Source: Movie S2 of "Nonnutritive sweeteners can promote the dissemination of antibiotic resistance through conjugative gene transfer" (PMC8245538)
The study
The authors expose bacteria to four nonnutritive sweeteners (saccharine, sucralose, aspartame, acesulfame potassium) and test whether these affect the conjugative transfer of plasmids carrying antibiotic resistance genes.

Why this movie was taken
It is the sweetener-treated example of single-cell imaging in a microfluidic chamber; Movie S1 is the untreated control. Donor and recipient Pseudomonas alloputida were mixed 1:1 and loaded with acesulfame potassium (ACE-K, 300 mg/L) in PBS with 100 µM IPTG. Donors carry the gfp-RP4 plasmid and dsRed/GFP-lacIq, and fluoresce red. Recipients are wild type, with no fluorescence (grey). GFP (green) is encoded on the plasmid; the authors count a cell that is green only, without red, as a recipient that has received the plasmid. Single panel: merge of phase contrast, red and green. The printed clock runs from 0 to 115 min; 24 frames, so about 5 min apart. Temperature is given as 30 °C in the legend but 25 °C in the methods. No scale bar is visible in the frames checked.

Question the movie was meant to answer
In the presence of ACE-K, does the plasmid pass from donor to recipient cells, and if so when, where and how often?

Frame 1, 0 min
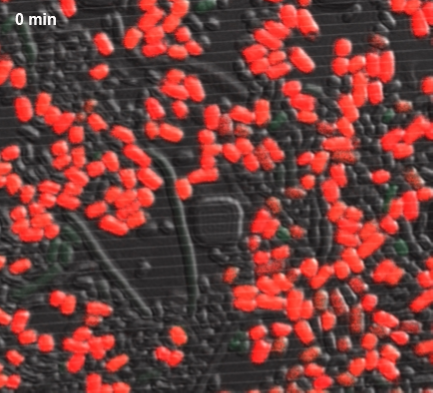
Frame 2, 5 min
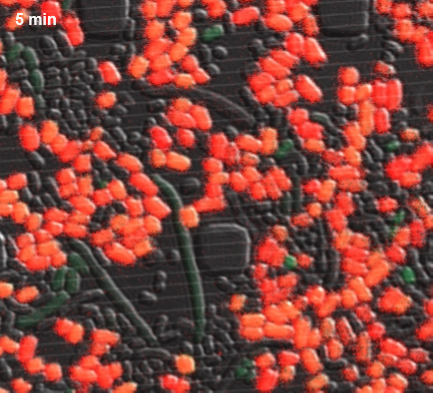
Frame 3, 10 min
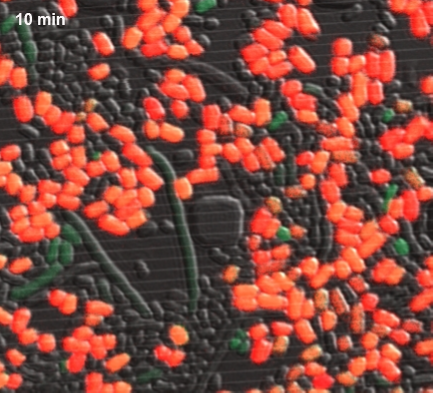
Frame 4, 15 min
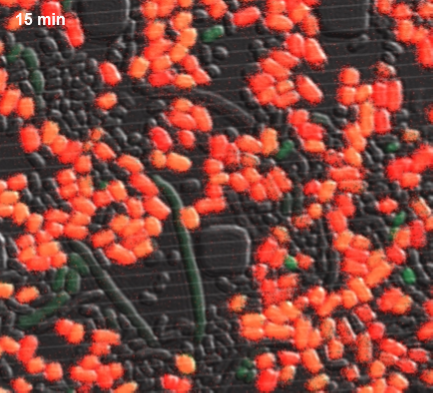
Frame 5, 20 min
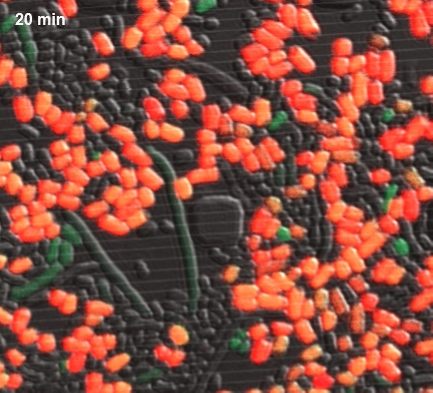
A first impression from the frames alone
Early time points reuse pictures with GFP rescaled, so the early GFP rise is not a time course. The 10 and 20 min pictures match in every cell position and in fine texture, as do 0 and 25 min. GFP is higher by nearly one factor in all donors (about 1.2 and 3.8 in my notes). The 5 and 15 min pictures have loose cells placed as they are near the end. Living, partly motile cells would not return to identical positions and texture. The order or identity of early frames is therefore doubtful, and the apparent donor and transconjugant brightening cannot be read as expression. The cause (assembly error, display scaling or deliberate interpolation) cannot be decided from the movie.

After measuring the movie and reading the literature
Early movie frames are reused, re-brightened pictures
In a movie said to show a resistance plasmid spreading within minutes, four of the first six time points are two pictures each shown twice with the green turned up, and the other two look like pictures from late in the recording, so the early rise in green is not a reliable record over time.

First, what could not be tested: no raw files, timestamps or separate channels exist here, so cause and intent stay open, and I cannot say whether the counts in Fig. 2c-h used these frames.

A recipient that acquires RP4 carrying gfp should turn green. In Movie S2 everything brightens in green over the first 30 min. For four of the first six time points that change is within a picture shown twice. The 10 and 20 min frames match at r=0.9986 and the 0 and 25 min frames at 0.983, with essentially zero shift; no other of 276 pairs exceeds 0.894. Each copy predicts all colour channels of the other (R2 0.985-0.999; 16 other pairs reach at most 0.94), so the fluorescence is reused too. Green differs by 1.20 and about 3.5-3.75, similar in donors and green-only cells.

Two simpler tests had been inconclusive for the 0/25 min pair: red edges matched no better than in a true neighbour pair, and GFP texture barely better. Red brightness also changed between those two frames.

The 5 and 15 min frames (2 of 24) carry late content by drift (-27.7 and -28.4 px, against about 0 for their neighbours) and by green-only/donor composition in 12 bodies. They match the last frame poorly (r 0.73-0.74), and the loose cells of one fit 80 min best, so their exact slot is unknown.

The control, Movie S1, repeats the reuse: 9 of 25 frames in four groups. Its first seven clock times come from three pictures in the order 1,2,3,2,1,3,2. Donor green climbs steadily from 9.3 to 27.7, then falls to 19.3, while one recipient's level relative to donors goes back and forth with the picture: 0.22, 0.23, 0.48, 0.27, 0.22, 0.53, 0.31.

For biology, the clock over about the first 30 min cannot time transfer in these two movies. In the central area of S2, 0 of 12 green-only bodies newly appear relative to donors; 10 fall slightly and 2 dim filaments rise about 1.35-fold. Edges and dim cells were untested, so the legend's 20 events are not refuted. In S1, 2 of 6 bodies truly turn green, so transfer itself is not in doubt.

The source text, all of Fig. 2 and the movie legends state neither reuse nor rescaling where I read them. The nearest opened paper, PMC4941872, classifies duplicated still figures; left as new is this case, in movies. It is an artefact that removes evidence, not a new biological effect.

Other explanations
1. Separate exposures of a still field. Against: duplicates stand far above all other 274 S2 pairs (0.983 and 0.9986 v at most 0.894). Likelihood 0.01.
2. Stale phase image with fresh fluorescence. Needed test: are the fluorescence channels also the same? Run in a check: yes in all channels (green-only G R2 0.982 and 0.999 v at most 0.94); in S1 red texture 0.992-0.999. The earlier simple tests in S2 (red edge, GFP texture) did not exclude this for f1/f6. Likelihood 0.01.
3. Interpolation between frames. Against: f2 and f4 have late drift, not intermediate drift; no mixed positions in the duplicates. Likelihood under 0.02.
4. Automatic contrast per frame. Does not explain reuse, or different gain on one image, unless the image was loaded twice in differently scaled stacks. Not testable here. Likelihood 0.1 as part of the cause.
5. Innocent assembly error v deliberate step. Recurs in 2 of 2 movies with gain following the clock, but intent is not testable. Cannot tell.
6. Decoder repeat. Against: copies differ in clock and green level. Likelihood under 0.01.
7. Real GFP induction or maturation over 0-25 min. Cannot act between copies of one image. Some real change over the recording remains possible: 2 of 12 green-only bodies (the dim long filaments) rise 1.33-1.36 fold relative to donors. A uniform rise in all cells cannot be separated from gain.

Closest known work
- PMC4941872 (Bik 2016, mBio; opened at passages), the nearest: classes of figure duplication - simple, repositioned, altered. Same: one image standing for different conditions, with altered appearance. Differs: still figures. Left as new: this particular case, in 2 of 2 movies of one paper, with green gain following the printed clock.
- PMC8245538 (source; opened): presents both movies as time courses.
- PMC12505991 (result only): duplicate screening of still images at a journal.
- PMC7314908 (result only): RP4 transfer between P. putida strains; transfer itself is plausible. Not a test of these frames.
- PMC9762752, PMC8397710, PMC8776823 (results only): related exposure studies, not these movies.

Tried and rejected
- Unregistered correlation: hid late similarity because of drift; replaced by a check.
- Red-edge and GFP-texture tests in S2: inconclusive for f1/f6 (0.83, equal to f5/f6; 0.97 v 0.96 for f2/f4). Replaced by the re-render test.
- A shown parent frame for f2 or f4: none (best 0.88).
- Other S1 near matches (8/13, 12/20, 9/16, 14/23): still cells, but red differences of 10-16 levels show separate exposures.
- Newly green cells in S2: 0 of 12 bodies; 10 of 12 change 0.74-0.96 fold relative to donors and 2 rise 1.33-1.36 fold. The same kind of measure finds 2 of 6 S1 bodies turning green (0.22 to about 1.0). Field edges, very dim cells and cells hidden by donor glow not tested, so the legend's 20 events are not refuted.
- Matching Fig. 2 crops to movie fields: figure files not available to scripts.

